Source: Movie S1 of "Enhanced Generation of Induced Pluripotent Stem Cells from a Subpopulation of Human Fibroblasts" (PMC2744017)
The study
The authors derive fibroblast lines from adult human skin biopsies, sort the cells by the surface antigen SSEA3, transduce them with retroviruses carrying OCT4, SOX2, KLF4 and cMYC, and compare how they reprogram to induced pluripotent stem cells (iPSCs). Candidate iPSC lines are then characterised.

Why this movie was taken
It is part of the characterisation of the control line, HiPS-1, made from unsorted fibroblasts of the line HUF1 (healthy adult male). To let them differentiate spontaneously, iPSCs were grown as embryoid bodies in suspension for 8 days in DMEM + 20% FBS, then moved to gelatin-coated dishes in the same medium to attach, and followed for up to 3 weeks. The movie shows material from these cultures in a single view. No fluorescent marker is described; the image looks like transmitted light, but the imaging mode is not stated. Day of culture, frame interval, playback speed and scale are not given, and nothing is labelled in the frames.

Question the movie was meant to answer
Do the differentiated cultures show any functional activity typical of a specialised cell type, and if so, where in the field and with what timing?

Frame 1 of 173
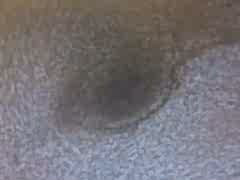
The system is an embryoid body derived from human iPSCs. It has probably settled on gelatin and begun to spread, since the frame shows a dense, rounded mass bounded by a sharp, curved edge, next to a thinner, granular area that is probably flat outgrowth. With no stain described, the contrast comes from thickness: the core transmits least light, presumably because many cell layers are stacked there, and the dark line along the margin may be a compact surface layer or a fold.

In suspension, pluripotent cells lose their self-renewal cues, and signalling between neighbours, together with serum factors, pushes them toward ectoderm, mesoderm and endoderm without a directed order. Few specialised functions can be seen without labels. The clearest is contraction: in other human pluripotent cultures, mesoderm-derived cardiomyocytes form patches in which spontaneous depolarisation spreads through gap junctions, calcium enters and is released from internal stores, and sarcomeres shorten together. Such a patch would tug rhythmically on its surroundings, whereas skeletal-type muscle would more likely twitch irregularly, and migration would be slow and would not reverse.

This single frame fixes only the resting reference. Cell identity and activity are still unknown, and individual cells are not resolved; the test is whether the mass or its margin moves and returns repeatedly.

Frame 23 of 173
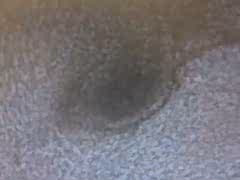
The embryoid body contracts once and recoils. It rests until frame 13. Between frames 13 and 14 the notch, where its margin meets the neighbouring tissue, is drawn into the mass and leaves a kinked projection just below it. The diffuse opposite end moves the other way, so the two ends approach by about 3% of the mass's length. The core darkens by about 5% relative to the surroundings, as expected if tissue bunches and thickens the light path. Release begins at frame 16, is largely done by frame 17, and the mass then rests to the current frame.

Opposite ends converging while the sparse area outside stays still rules out stage drift as the cause, and a full return within a few frames argues against spreading or migration. The likeliest source is a coupled patch of cardiomyocyte-like cells inside the thick mass: shared shortening would pull the ends together, and stretched tissue would recoil as calcium is cleared and cross-bridges detach.

One cycle cannot show a rhythm, and a single twitch of another muscle type remains possible.

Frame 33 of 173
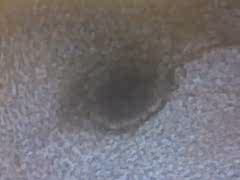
The embryoid body contracts a second time, in the last frame of this interval. It rests through frame 32, then within one frame the notch is pulled into the mass, the margin just below it turns into a kinked projection, the rim fold curls more tightly and the diffuse opposite end moves inward. The core darkens by about as much as in the first pull, which fits tissue bunching as it shortens.

The free rim between the two ends does not retreat and even bulges slightly outward, as expected if the mass keeps its volume while shortening along its length. The sparse surroundings stay in place, so the force arises in the mass. A long pause followed by a sudden, stereotyped pull fits muscle-like activation better than spreading or migration. Cardiomyocytes are the best guess, with the pause being the wait for the next spontaneous depolarisation.

The two onsets are 19 frames apart. One interval does not establish a rhythm, and recoil from this pull has yet to appear.

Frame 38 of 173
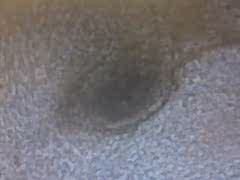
The embryoid body relaxes from its second pull. The notch moves back out, the kinked projection below it merges into the rounded flank, the rim fold opens and the diffuse opposite end spreads outward again. More than half of the shortening is gone within two frames, and by frame 38 only about a tenth remains. The core lightens over the same few frames, which fits unbunching of tissue.

The pull took one frame and the return takes several. In muscle, shortening starts when calcium rises and cross-bridges attach, whereas relaxation must wait for calcium to be removed and for stretched neighbours and matrix to restore the shape. Two full cycles of the same form strengthen the case for muscle-like contraction over spreading or migration. The sparse outgrowth has stayed still throughout, so the force probably arises within the mass. Coupled cardiomyocytes remain the likeliest source, but more cycles are needed to test for a regular rhythm.

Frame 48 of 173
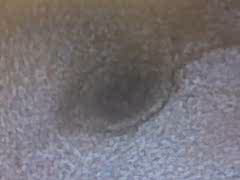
The embryoid body stays at rest for this whole interval. The notch, flank and diffuse opposite end hold their positions, and the core keeps its resting density. If a contractile patch lies inside, this is its relaxed phase: cytosolic calcium is low, few cross-bridges are attached, and tissue elasticity and anchorage hold the shape.

The slight sharpening of the rim fold in the last frame comes with a refresh of the image texture, and the ends of the mass do not approach, so it is not a pull. The interval ends 15 frames after the second onset, short of the 19 frames between the first two, so the quiet is compatible with a rhythm but does not test it.

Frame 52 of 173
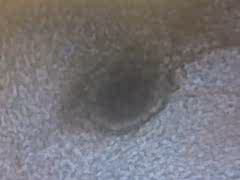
The embryoid body contracts a third time, with the same deformation as before. It is still at rest at frame 50. At frame 51 the notch begins to draw into the mass and the opposite end begins to move inward, and by frame 52 both have gone as far as in the earlier pulls. The kinked projection below the notch stands out, the rim fold curls around the mass and the core darkens. The sparse surroundings stay still.

Repeating the same shape suggests that the same patch shortens against the same attachments. Cardiomyocyte-like cells coupled by gap junctions would do this, because each spontaneous depolarisation recruits the whole patch. Both ends start moving in the same frame, so any spread of activation across the mass is too fast to resolve here.

This onset comes 18 frames after the second, against 19 between the first two. Two nearly equal intervals point to a pacemaker rather than irregular twitching, though recoil from this pull has yet to appear.

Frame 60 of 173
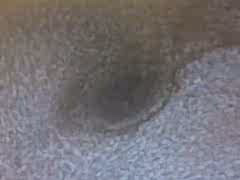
The embryoid body relaxes from its third pull and then rests. It is still strongly shortened at frame 53, less than half shortened at frame 54, and close to its resting length by frame 55. The notch moves back out, the kinked projection below it merges into a smooth curve, the rim fold opens and the diffuse opposite end spreads out again, so the shortening involved much of the mass and not just the rim. From frame 56 onward nothing moves beyond the flicker.

Three similar pull-and-return cycles make muscle-like contraction convincing. Coupled cardiomyocyte-like cells would release together as calcium is pumped back into stores and out of the cell, leaving stretched tissue and matrix to restore the shape. The rest afterward is probably the wait for the next spontaneous depolarisation, which at the spacing so far would come near frames 69 to 70.

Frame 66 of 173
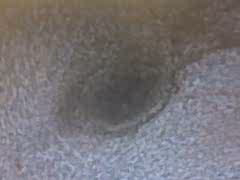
The embryoid body remains at rest, and no fourth pull begins. The notch, flank and diffuse opposite end keep the positions they had after the last recoil, and the core keeps its resting density. A contractile patch in this state would be relaxed, with cytosolic calcium low and elastic, anchored tissue holding the shape until the next spontaneous depolarisation.

In the last two frames the whole view shifts, mass and surroundings together, so the small change in the margin there is not shortening. The interval ends 15 frames after the third onset. Earlier onsets were 19 and 18 frames apart, so a steady pacemaker would not yet be expected to fire.

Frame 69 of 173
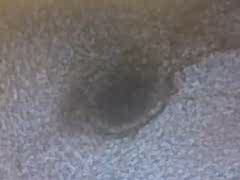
The embryoid body contracts a fourth time. It is close to rest at frame 67, then by frame 68 the notch is drawn into the mass, leaving the same stepped projection as in the earlier pulls, and by frame 69 the shortening is at its greatest. The diffuse opposite end moves inward at the same time and the core darkens. The whole view also shifts during these frames, but drift would carry both ends the same way, whereas here they converge.

The onset falls 17 frames after the third, close to the earlier 19 and 18. That favours a repeating pacemaker over irregular twitching. In a coupled cardiomyocyte patch, the likeliest source, spontaneous depolarisation would raise calcium throughout and shorten the cells almost together, which would explain the fast onset and the repeated shape. Recoil has not yet appeared.

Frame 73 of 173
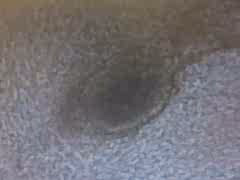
The embryoid body relaxes from its fourth pull. Nearly half of the shortening is lost by frame 70, and more than two thirds by the current frame. The notch moves back out, the stepped projection below it blends into a rounder margin, the diffuse opposite end spreads outward, and the core regains its resting density by about frame 72. The last part of the return looks slower than before, but the whole view is shifting in these frames, so the slow tail is uncertain.

Release starts straight after the peak, with no sustained hold. A coupled cardiomyocyte-like patch would do this if its cells let go as calcium is cleared and stretched tissue springs back. Four similar cycles, with onsets 19, 18 and 17 frames apart, make rhythmic beating the best reading. Irregular skeletal-type twitching is less likely, but cardiomyocyte identity remains an inference without markers or electrical recording, and the true rate is unknown.

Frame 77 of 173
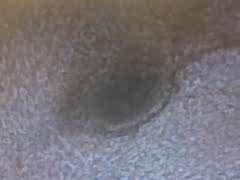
The embryoid body finishes settling after its fourth pull, and no fifth pull appears. A small residual shortening fades steadily to nothing by frame 77, leaving the smooth, rounded resting margin. The core keeps its resting density throughout, so nothing suggests another activation.

If the active cells are cardiomyocyte-like, most have probably cleared their calcium and detached their cross-bridges, leaving elastic, anchored tissue to set the shape until the next spontaneous depolarisation. A pause here fits the earlier spacing of 17 to 19 frames, which would put the next pull at about frames 85 to 87. This quiet stretch is compatible with rhythmic beating but adds no new cycle.

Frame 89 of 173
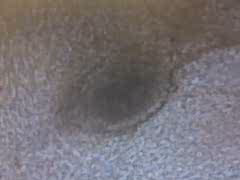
The embryoid body contracts a fifth time, when a regular rhythm predicted it would. It rests until frame 85. At frame 86 the notch and the diffuse opposite end start to converge, and by frame 87 the kinked projection below the notch has returned and the rim fold has curled around a denser core. By the current frame about three quarters of the shortening has already been released: the margin rounds out, the fold opens and the far end spreads again.

Onsets now lie 17 to 19 frames apart across four intervals, which strongly favours a pacemaker over irregular twitching. Probably a few spontaneously depolarising cells set the interval, and gap junctions recruit the rest of a cardiomyocyte-like patch, giving the same quick pull each time. Markers or electrical recording would be needed to confirm that identity, and the rate in real time remains unknown.

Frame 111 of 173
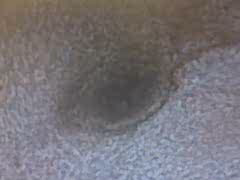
The embryoid body finishes relaxing, rests, then contracts a sixth time and recovers, all within this interval. A trace of the fifth pull fades by about frame 95, and the mass then holds its resting shape through frame 105. At frame 106 the notch is suddenly drawn in, the diffuse opposite end moves toward it and the core darkens. By frame 107 about a third of the shortening has been released, by frame 108 about three quarters, and by frames 110 to 111 the mass is back at rest. A small knob below the notch belongs to the resting margin and is not a sign of remaining tension.

The onset comes 20 frames after the fifth, the longest interval so far but close to the earlier 17 to 19. The quick pull and slower return fit a coupled cardiomyocyte-like patch: depolarisation probably activates the cells almost together, while relaxation waits on calcium removal and elastic recoil. The sparse outgrowth stays still, so the force source probably lies within the mass.

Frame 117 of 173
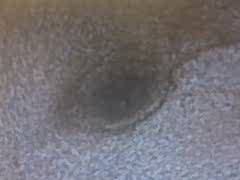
The embryoid body is at rest throughout this interval. It had already recovered from its sixth pull, and the notch, flank and diffuse opposite end now hold their places. The image texture changes at frame 114, which makes the flank look rounder for a moment, but the two ends of the mass do not move apart, so no further release is taking place.

If the source is a cardiomyocyte-like patch, its cells are probably in the relaxed phase, with low calcium and few attached cross-bridges, while pacemaker cells drift toward threshold. The quiet is expected: at the earlier spacing of 17 to 20 frames the next pull would come near frames 123 to 126.

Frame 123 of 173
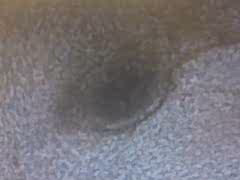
The embryoid body stays at rest until the last frame of this interval, where a seventh pull may be just starting. From frames 118 to 122 the notch and the opposite end hold their resting positions. At frame 123 they may have begun to converge, but by only about a seventh of a full pull, and the core has hardly darkened.

The frame before a full pull has sometimes shown a similarly small movement, possibly the first cells of the patch shortening before the rest are recruited, or simply the instant at which that frame was taken. It falls 17 frames after the sixth onset, near the time a steady pacemaker predicts. The movement is too close to the flicker to count as a beat unless the ends keep converging and then recoil.

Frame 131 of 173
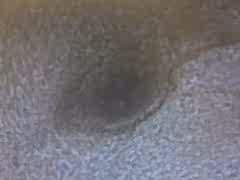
The embryoid body contracts a seventh time and recovers. By frame 124 the notch is clearly drawn in and the diffuse opposite end has moved toward it, and at frame 125 the shortening is greatest and the core is compact. At frame 126 most of it has already been released, and by frame 129 the mass is back near its resting shape, where it stays through frame 131. The small knob below the notch is part of that resting margin. The sparse outgrowth does not move with the pull, which argues against drift.

The shortened state lasts about two frames and most of the return takes only one or two more. In a cardiomyocyte-like patch, this probably reflects coordinated calcium removal and cross-bridge detachment, with elastic tissue restoring the shape. The onset comes 18 frames after the sixth, keeping the spacing at 17 to 20 frames and supporting one persistent pacemaker, though cell identity remains inferred.

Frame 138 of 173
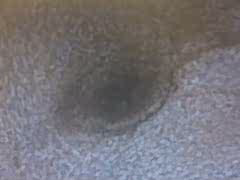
The embryoid body is at rest throughout this interval, with its recovery from the seventh pull complete; no eighth pull is visible yet. The notch, flank and diffuse opposite end shift only within the flicker. The slightly rounder look of the flank at frame 138 is also within that range and comes with a change in image texture, so it is not a further stage of release.

If the source is a cardiomyocyte-like patch, most cells have probably cleared their calcium while the pacemaker cells drift back toward threshold. The pause fits the earlier spacing of 17 to 20 frames, which puts the next onset at about frames 141 to 144. It adds no new cycle, so a pull in that window would be the next real test of the rhythm.

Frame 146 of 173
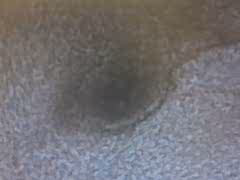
The embryoid body contracts an eighth time, inside the window a steady pacemaker predicted. It rests through frame 141, then by frame 142 the notch has been drawn in, the kinked projection below it has returned, and the rim fold has curled around a more compact core. The diffuse opposite end moves inward in the same frame. The shape holds through frame 143, about half of the shortening is gone at frame 144, and by frames 145 to 146 the mass is back at rest.

The pull takes about one frame and the release two to three. That asymmetry fits a cardiomyocyte-like patch, in which gap junctions probably spread depolarisation almost at once, while relaxation waits for calcium removal and tissue recoil.

Eight onsets 17 to 20 frames apart make a persistent pacemaker much likelier than irregular skeletal-type twitching. Rhythm alone does not rule out other spontaneously active muscle, such as smooth muscle, without the true rate or markers.

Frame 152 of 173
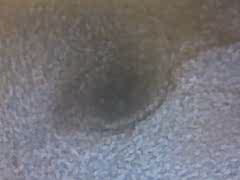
The embryoid body rests after its eighth pull, and no new contraction begins. The notch, flank and diffuse opposite end stay where the last recoil left them, within the flicker, and the core keeps its resting density. The rounder look of the flank at frame 152 comes with a texture change and is not further recovery. The margin does not advance, so there is no sign of spreading over this time.

If a cardiomyocyte-like patch is the source, its cells have probably cleared most of their calcium and detached their cross-bridges, while pacemaker cells depolarise slowly toward threshold. The eight onsets average about 18 frames apart, so a steady pacemaker should trigger the next pull near frames 159 to 161. This pause is compatible with that rhythm but adds no new cycle.

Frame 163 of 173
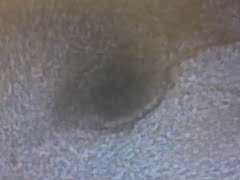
The embryoid body contracts a ninth time, inside the window a steady pacemaker predicted. It stays near rest through frame 159. At frame 160 the notch is drawn in, the stepped projection below it stands out, and the rim fold curls more tightly around a compact core, while the diffuse opposite end moves inward. The shape is largely held at frame 161, and by the current frame the fold has opened and more than half of the shortening is gone, so release is under way but not complete. The whole view also shifts during this pull, but the two ends of the mass converge, which drift cannot produce.

The onset falls 18 frames after the eighth. The nine onsets average about 18 frames apart, ranging only from 17 to 20, with no clear trend. In a cardiomyocyte-like patch, that steadiness probably reflects spontaneously depolarising cells that reach threshold after a consistent delay and recruit their neighbours through gap junctions. Rhythmic contraction is now well supported, while cardiac identity remains an inference.

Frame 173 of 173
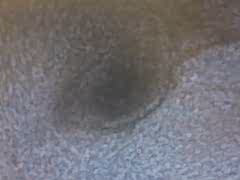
The embryoid body completes its release from the ninth pull in the first two or three frames, then rests, and no tenth pull begins before the movie ends. The notch moves back out and the mass regains its resting shape by about frame 166. If the source is a cardiomyocyte-like patch, calcium is probably low and most cross-bridges detached, while pacemaker cells drift toward threshold. The earlier spacing puts the next onset near frames 177 to 180, so this pause fits the rhythm without testing it again.

Overall, the movie supports rhythmic contraction of the dense mass, about once every 18 frames. Its two ends converge at each pull, tissue joined to it beyond the notch is tugged along, and the sparse outgrowth beside the free rim stays nearly still. Some HiPS-1 derivatives have therefore probably acquired a coupled, spontaneously active contractile apparatus. Cardiomyocytes are the likeliest identity, but markers or recordings are needed to confirm it, and the beat rate in real time is unknown.

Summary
The dense mass, probably an attached embryoid body derived from HiPS-1, contracts as a unit and recoils nine times. Pulls begin at frames 14, 33, 51, 68, 86, 106, 124, 142 and 160, about 18 frames apart (range 17 to 20). In each, the notch is drawn into the mass, the diffuse opposite end moves toward it, and the two approach by roughly 2–3% of the mass's length within one or two frames. The free rim between them bulges slightly, a kinked projection stands out below the notch, and the core darkens by about 5% as tissue bunches. Most of the release takes two to four frames, and the mass then rests until the next pull.

The likeliest mechanism is a cardiomyocyte-like patch. A few spontaneously depolarising cells would set the interval, gap junctions would recruit their neighbours, and rising calcium would shorten sarcomeres together. Calcium removal and elastic recoil from anchored tissue would restore the shape. None of these molecular steps is visible. The movie ends at frame 173, in the pause after the ninth pull.

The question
The movie answers this partly. It supports functional activity well: rhythmic contraction of the dense mass, strongest at the notch end and the opposite end, with little movement of the sparse outgrowth beside the free rim. Frame 52 shows the shortened state and frame 60 the rested state; frames 13–18, 85–89, 105–110 and 141–146 show whole cycles. The view drifts slowly, but the two ends move in opposite directions, so drift, spreading and irregular skeletal-type twitching fit poorly. The paper's companion movie of HiPS-2C cultures, which its caption calls beating cardiomyocytes, also shows a steady rhythm, about every 25 frames. This movie does not settle cell identity: cardiomyocytes are the best inference, but smooth muscle remains possible. Timing is known only in frames, so beats per minute cannot be given. Onsets are good to about one frame, apart from a few repeated frames in the file.

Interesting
1. The mass pulls faster than it releases, and recovers fully before the next beat. Slow calcium removal, as in immature cardiomyocytes, or viscous tissue could explain the asymmetry. Confidence is high for the pattern and low for the cause, because each phase spans only a few frames. Faster calcium imaging with edge tracking would show whether recoil lags calcium decline. Blocking the calcium pump SERCA is a poor test alone, because it shrinks and finally abolishes calcium transients in human iPSC cardiomyocytes [PMC3069979].

2. The interval stays near 18 frames without clear trend, suggesting one dominant pacemaker. Confidence is fairly high, with nine onsets. Both ends start in the same frame, so the origin cannot be located. Optical mapping or a multielectrode array could find it, and uncoupling gap junctions would test how the rhythm is shared. Ivabradine would test the pacemaker (HCN) current only partly, since it may also block sodium channels at similar concentrations [PMC9108390].

3. The notch end moves about twice as far as the opposite end, tissue beyond the notch is tugged toward the mass, and the free rim bulges instead of retreating. Contractile cells may be aligned along the length of the mass, or the notch end may simply be less firmly attached. Confidence is high for the pattern, low for the cause. Traction-force imaging followed by cardiac troponin T, α-actinin and smooth-muscle marker staining would distinguish these.

